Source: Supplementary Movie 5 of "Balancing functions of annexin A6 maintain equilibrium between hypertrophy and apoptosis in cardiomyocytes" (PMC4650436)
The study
The authors treat H9c2 cardiomyocytes with drugs that induce hypertrophy, such as phenylephrine (PE), raise or lower the level of Anxa6, a calcium-dependent phospholipid-binding protein, and examine mitochondria and cell death.

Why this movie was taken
It shows mitochondria in living H9c2 cells of a stable line expressing Anxa6-EGFP, after 48 h of PE (printed on the frames). Time-lapse confocal imaging, single panel with an inset at upper right. Red (pseudocolour): mito-RFP, mitochondria. Green (pseudocolour): EGFP, marking Anxa6 expression. Blue: nuclei (Hoechst 33342 in the related figure; not stated for the movie). The printed clock runs from 00:00:00 to 00:04:40 over 29 frames, about 10 s apart. Scale bar 10 µm.

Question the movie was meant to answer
What shape do the mitochondria have in these PE-treated cells, and how, if at all, do they move or change over the recording?

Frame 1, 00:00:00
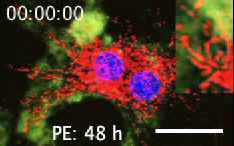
H9c2 cells are rat heart-derived myoblasts, and after 48 h of phenylephrine, which acts through α1-adrenergic receptors, they should be under hypertrophic drive, though one frame without a control cannot show enlargement. Their mitochondria normally form a changing population: fusion by mitofusins and OPA1 joins them into tubules, Drp1 divides them, and kinesin and dynein carry them along microtubules. Anxa6 binds acidic phospholipids when calcium rises, linking membranes to calcium and cytoskeletal signalling. The experiment asks what mitochondrial shape and motion look like when this protein is supplied in excess.

At the start, mito-RFP shows mitochondria crowded around two nuclei, from either one binucleate cell or two touching cells, since no boundary is clear between them. From this mass, mitochondria extend into the cell's arms as short rods and threads lined up along each arm, probably following microtubules. The inset resolves elongated, apparently branched tubules and a loop alongside short pieces, so the population is mixed rather than wholly fragmented; the perinuclear mass is too dense to judge. Anxa6-EGFP is uneven, strong in a rounded neighbouring body and patchy along the arms, with little obvious overlap with most mitochondria. Movement, fusion and fission cannot be judged yet.

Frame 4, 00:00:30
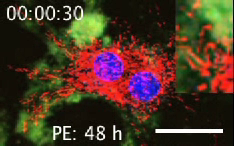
Individual mitochondria are already reshaping within tens of seconds, while the cell's overall mitochondrial layout holds. In the inset, the looped tubule at 0 s becomes an open arch by 10 s and a shorter hook by 20 to 30 s. Above it, a cluster of short pieces gives way to a bent thread. The paired tubules below persist as long, nearly parallel strands, and thinner stretches become visible at their outer ends.

This speed suits motors pulling or releasing tubules along microtubules, probably combined with elastic bending of the tubules. The opened loop could reflect Drp1-driven fission, and the bent thread end-to-end fusion, but tubules tilting out of the thin confocal plane would look the same, so neither is established. The perinuclear mass and the files of mitochondria in the arms stay in place, so motion is local, with no clear long-range transport. Anxa6-EGFP keeps its distribution, with no visible recruitment to the moving tubules.

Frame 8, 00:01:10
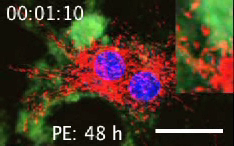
The mitochondria keep remodelling, and one now gives the best candidate for fission so far. In the inset, the bent thread loses its middle between 30 and 40 s, and by 50 s two compact, rounded bodies remain, still separate at 1:10. Drp1 constriction followed by recoil of the daughters would produce this, although a middle section dipping out of the confocal plane is not excluded. If this thread did form by fusion, the union was brief, like the fusion-then-fission pairs seen within a minute in HeLa cells [PMC3359327].

Nearby, the hook curls back into an almost complete ring, so the earlier opening of the loop was more likely bending or tilting than lasting division. The paired tubules stay distinct until 1:00, then blur into one band at 1:10, which could be sideways contact or defocus rather than fusion.

The perinuclear mass and the files in the arms hold their places, so remodelling remains local. The rounded Anxa6-EGFP body does move: its border begins to advance over the base of the arm shown in the inset, through spreading or displacement of the body. Anxa6-EGFP shows no clear gathering at the apparent break.

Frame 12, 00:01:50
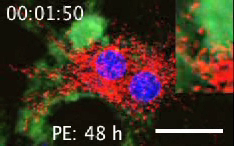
The mitochondria look shorter in the inset and more open in the perinuclear mass, but no sudden wave of fission crosses the cell. mito-RFP over the central cell has fallen smoothly, by about 13% since 0:00, while Hoechst brightness and the size of both nuclei stay steady. Gradual bleaching, which hides faint connections and reveals gaps in the dense mass, therefore explains part of the change better than a sudden refocus. At 1:50 only the middle arm changes abruptly, its files softening into blobs; the other arms and the mass change no more than before. Slow, real fragmentation, from PE-linked calcium signalling or light stress, remains possible.

The fission candidate is stronger: in the inset, the upper body loses its short extension by 1:30, becomes a compact sphere and does not rejoin its partner, which fades in and out, probably near the edge of focus. The ring opens again, and the paired tubules remain a merged band whose outer end fades, so retraction and defocus cannot be separated.

The rounded Anxa6-EGFP body keeps advancing over the arm's base, and the sphere sits just ahead of its border, so some displacement here may be carried by the body rather than driven by motors.

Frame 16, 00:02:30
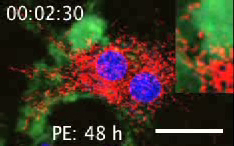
The mitochondria stay a mixed population of short rods, dots and some longer tubules, and no wave of fragmentation builds up. mito-RFP continues its smooth decline with steady Hoechst, and the thread at the tip of the middle arm stays in view. The perinuclear mass remains more open, and in the inset one dark pocket persists among its mitochondria.

A second candidate for division appears beside the rounded Anxa6-EGFP body. A short mitochondrion stretches into an arc along the body's border at 2:00, and by 2:30 its signal dips by about a third at mid-length, as Drp1 constriction would produce. Stretching over the advancing border, or two touching mitochondria drawing apart, could look the same.

The tubule along the cell margin reappears from 2:00 as a thread reaching the dense mass, so its earlier fading was probably defocus. The sphere left by the first apparent break stays compact and separate, shifting by less than its own diameter. Its fading partner brightens at 2:10, seems to join a neighbouring piece at 2:20, then dims; contact or overlap are both possible. A small loop at the edge of the mass widens until its strand lies against a formerly separate body. Anxa6-EGFP shows no gathering at these contacts. A further nucleus, probably a neighbour's, edges into view beyond the lower arm.

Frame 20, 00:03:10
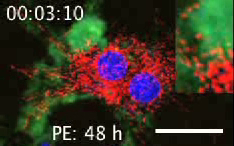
The second candidate for division now looks like two mitochondria. Beside the rounded Anxa6-EGFP body, the arc notched at 2:30 becomes two beads, and the signal between them falls progressively to below half of theirs by 3:10. Necking that deepens over 40 s fits Drp1-driven fission better than a flicker, but Drp1 is not labelled and a thin link may persist below detection. With an older neighbour the beads form a row along the advancing border of the body.

The mitochondria in the arms are still elongated. Those near the tip of the middle arm are drawn into a clearer straight thread by 3:10, probably by alignment along microtubules, while the other arms change little and both nuclei keep their size and Hoechst brightness. Neither fusion along whole arms nor a clear focus jump is needed.

At the edge of the perinuclear mass, the margin tubule still reaches the mass at 2:50, but its inner end separates at 3:00 and the gap remains at 3:10. Below it, a short column of mitochondria thins and leaves a rounded piece apart from 3:00. Fission or loss of mere contact could explain both. The earlier sphere stays compact and creeps slowly toward the nuclei without rejoining a partner. Anxa6-EGFP shows no enrichment at any of these gaps.

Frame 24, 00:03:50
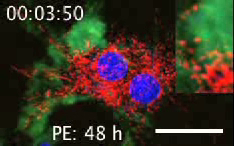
Mitochondria at the edge of the perinuclear mass now make new contacts as well as separating. In the inset, a dark gap divides the short column from the mass at 3:10 and 3:20; a bridge crosses it at 3:30 and persists through 3:50, longer than a one-frame flicker. Mitofusin- and OPA1-driven fusion would explain this, but mito-RFP cannot show whether membranes have merged or tubules merely touch or overlap. The rounded piece below briefly seems to meet the column again before fading, which weakens the earlier fission reading there.

Above, patches at the mass edge draw out into a curved strand, probably by bending. The margin tubule shortens into beads, through constriction or tilting out of focus. The two beads beside the rounded Anxa6-EGFP body stay apart, which supports a lasting division, and the earlier sphere stays compact and unjoined as it drifts on toward the nuclei.

The arms keep several threads alongside dots. The rounded Anxa6-EGFP body gradually dims and turns patchier as it spreads, so bleaching, thinning or a change in the body itself could be responsible; no enrichment appears at the bridge.

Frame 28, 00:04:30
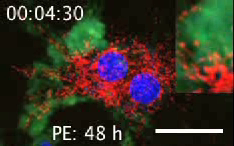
Contacts at the edge of the perinuclear mass are lasting, while other connections stay unstable. In the inset, the bridge from the short column to the mass has now held from 3:30 to 4:30 and thickens into oblique strands entering the mass. A full minute makes chance overlap less likely and suits fusion or stable tethering, but only exchange of matrix content between the two would prove merging.

The column's lower limb returns at 4:00 as a thread reaching the rounded piece, thins by 4:10 and is gone by 4:30. Such coming and going points to bending or leaving the optical section, and further weakens the earlier fission reading there. Mitochondria along the margin, beaded at 3:50, partly line up into a strand again, so that beading was not clearly lasting division. The curved strand above gathers into a stubby projection.

The sphere left by the first apparent break stays compact but has crept two to three of its own diameters since 1:10, along the advancing border of the Anxa6-EGFP body. The second sphere now level with it is not its lost partner; it can be followed back to a separate short rod near the margin. The two beads beside the body remain apart, the clearest lasting separation here. The arms keep their mixed threads and dots without long-range transport, and Anxa6-EGFP shows no gathering at the bridge.

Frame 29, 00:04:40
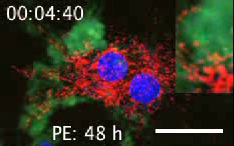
Mitochondria at the edge of the perinuclear mass are still reshaping as the recording ends, while the cell-wide layout holds. In the inset, the stubby projection spreads sideways into a small branched shape within 10 s, probably by bending or by neighbouring pieces coming into the section. The bridge to the mass persists to 4:40, now over a minute, still consistent with fusion or stable tethering. A faint tail runs from the sphere near the margin; this is the sphere that began as a separate rod, so the tail says nothing about the first apparent break. The two beads beside the rounded body stay separate, as divided mitochondria would.

Over 4 min 40 s, these PE-treated Anxa6-EGFP cells keep a mixed population of dots, rods and short threads, with local motion and changing contacts, but no clear long-range transport. Shapes near the base of the upper arm become shorter on balance as mito-RFP fades. The cells themselves also shift slowly: the rounded body's border advances about a quarter of a nuclear width toward the nuclei, and the first nucleus moves about a ninth of its width toward the second. Anxa6-EGFP never visibly gathers at contacts or gaps. Within this recording there are no control cells, so none of this can be assigned to Anxa6 or PE.

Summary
Mitochondrial shape reflects fusion by mitofusins and OPA1, Drp1-driven fission, and transport along microtubules. In other cells Anxa6 binds Drp1 and restrains fission until calcium rises, and mitochondria without it are fragmented [PMC3544845]. Here, after 48 h of PE, mito-RFP shows mitochondria packed around two nuclei and lined up along the cell's arms. At 0:00 the inset, the base of the upper arm beside a rounded Anxa6-EGFP body, holds long, apparently branched tubules and a loop. Tubules bend within 10 to 30 s. One thread becomes two compact bodies by 0:50, and a second mitochondrion necks from 2:30 into two beads that stay apart to 4:40; both are candidate fissions. From 3:30 to 4:40 a bridge joins a short column to the perinuclear mass, suggesting fusion or tethering.

By the end the inset's long tubules are mostly shorter pieces and the mass looks more open. mito-RFP in the central cell falls smoothly by about 30% while Hoechst stays level and the nuclei keep their size, so bleaching explains part of this and a sudden cell-wide focus change is unlikely; local tilting out of the section and modest real fragmentation remain possible. The arms keep their layout, and Anxa6-EGFP shows no gathering at contacts or gaps.

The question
The mitochondria are a mixture of dots, rods and threads, densest around the nuclei. Long tubules are clearest in the first minute, some persist past 2:20, and short forms prevail in the inset from about 3:00. They bend, separate and make contacts locally, without clear long-range transport, but some drift slowly as the rounded body advances. The best evidence of remodelling is the break at 0:30 to 0:50, the necking from 2:30 and the bridge from 3:30; none proves fission or fusion.

The study's companion movies give context. PE-treated cells carrying Anxa6 shRNA hold short mitochondria that hardly change through their movie. Untransfected cells still remodel at 48 h of PE but are nearly static by 72 h: after 2 min the image correlates with itself at about 0.5 in untreated cells, 0.6 at 48 h and 0.9 at 72 h, against 0.5 in the central cell here. Labels and magnification differ, so this only suggests that mitochondria remain mobile with added Anxa6; it does not show that Anxa6 is the cause.

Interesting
1. The cell richest in mito-RFP shows little visible Anxa6-EGFP among its central mitochondria, whereas the rounded body is bright in Anxa6-EGFP. Expression may differ between cells, or strong mito-RFP may hide EGFP in the overlay. The pattern is fairly clear, its cause is not. Separate channels, with Anxa6-EGFP measured per cell, would test this.

2. The rounded body loses about a third of its mito-RFP-channel signal by 1:10 and two thirds by 4:40, while its EGFP holds at first and then dims. Its border also advances about a quarter of a nuclear width toward the nuclei and it becomes more lobed. It could be a rounding or dying cell with bleaching autofluorescence or diffuse mito-RFP, or one respreading; I am unsure. A viability dye, an untransfected control and z-stacks would help.

3. Mitochondria in the inset shorten gradually, perhaps as a response to illumination, since mito-RFP bleaches throughout, or because the advancing body displaces them. My confidence is low. Lower light doses, z-stacks, a Drp1 inhibitor and photoactivatable matrix GFP could separate these and test whether the bridge exchanges matrix. If the printed 10 µm bar is right, the nuclei are under 5 µm wide, improbably small, so distances are given here in nuclear widths.

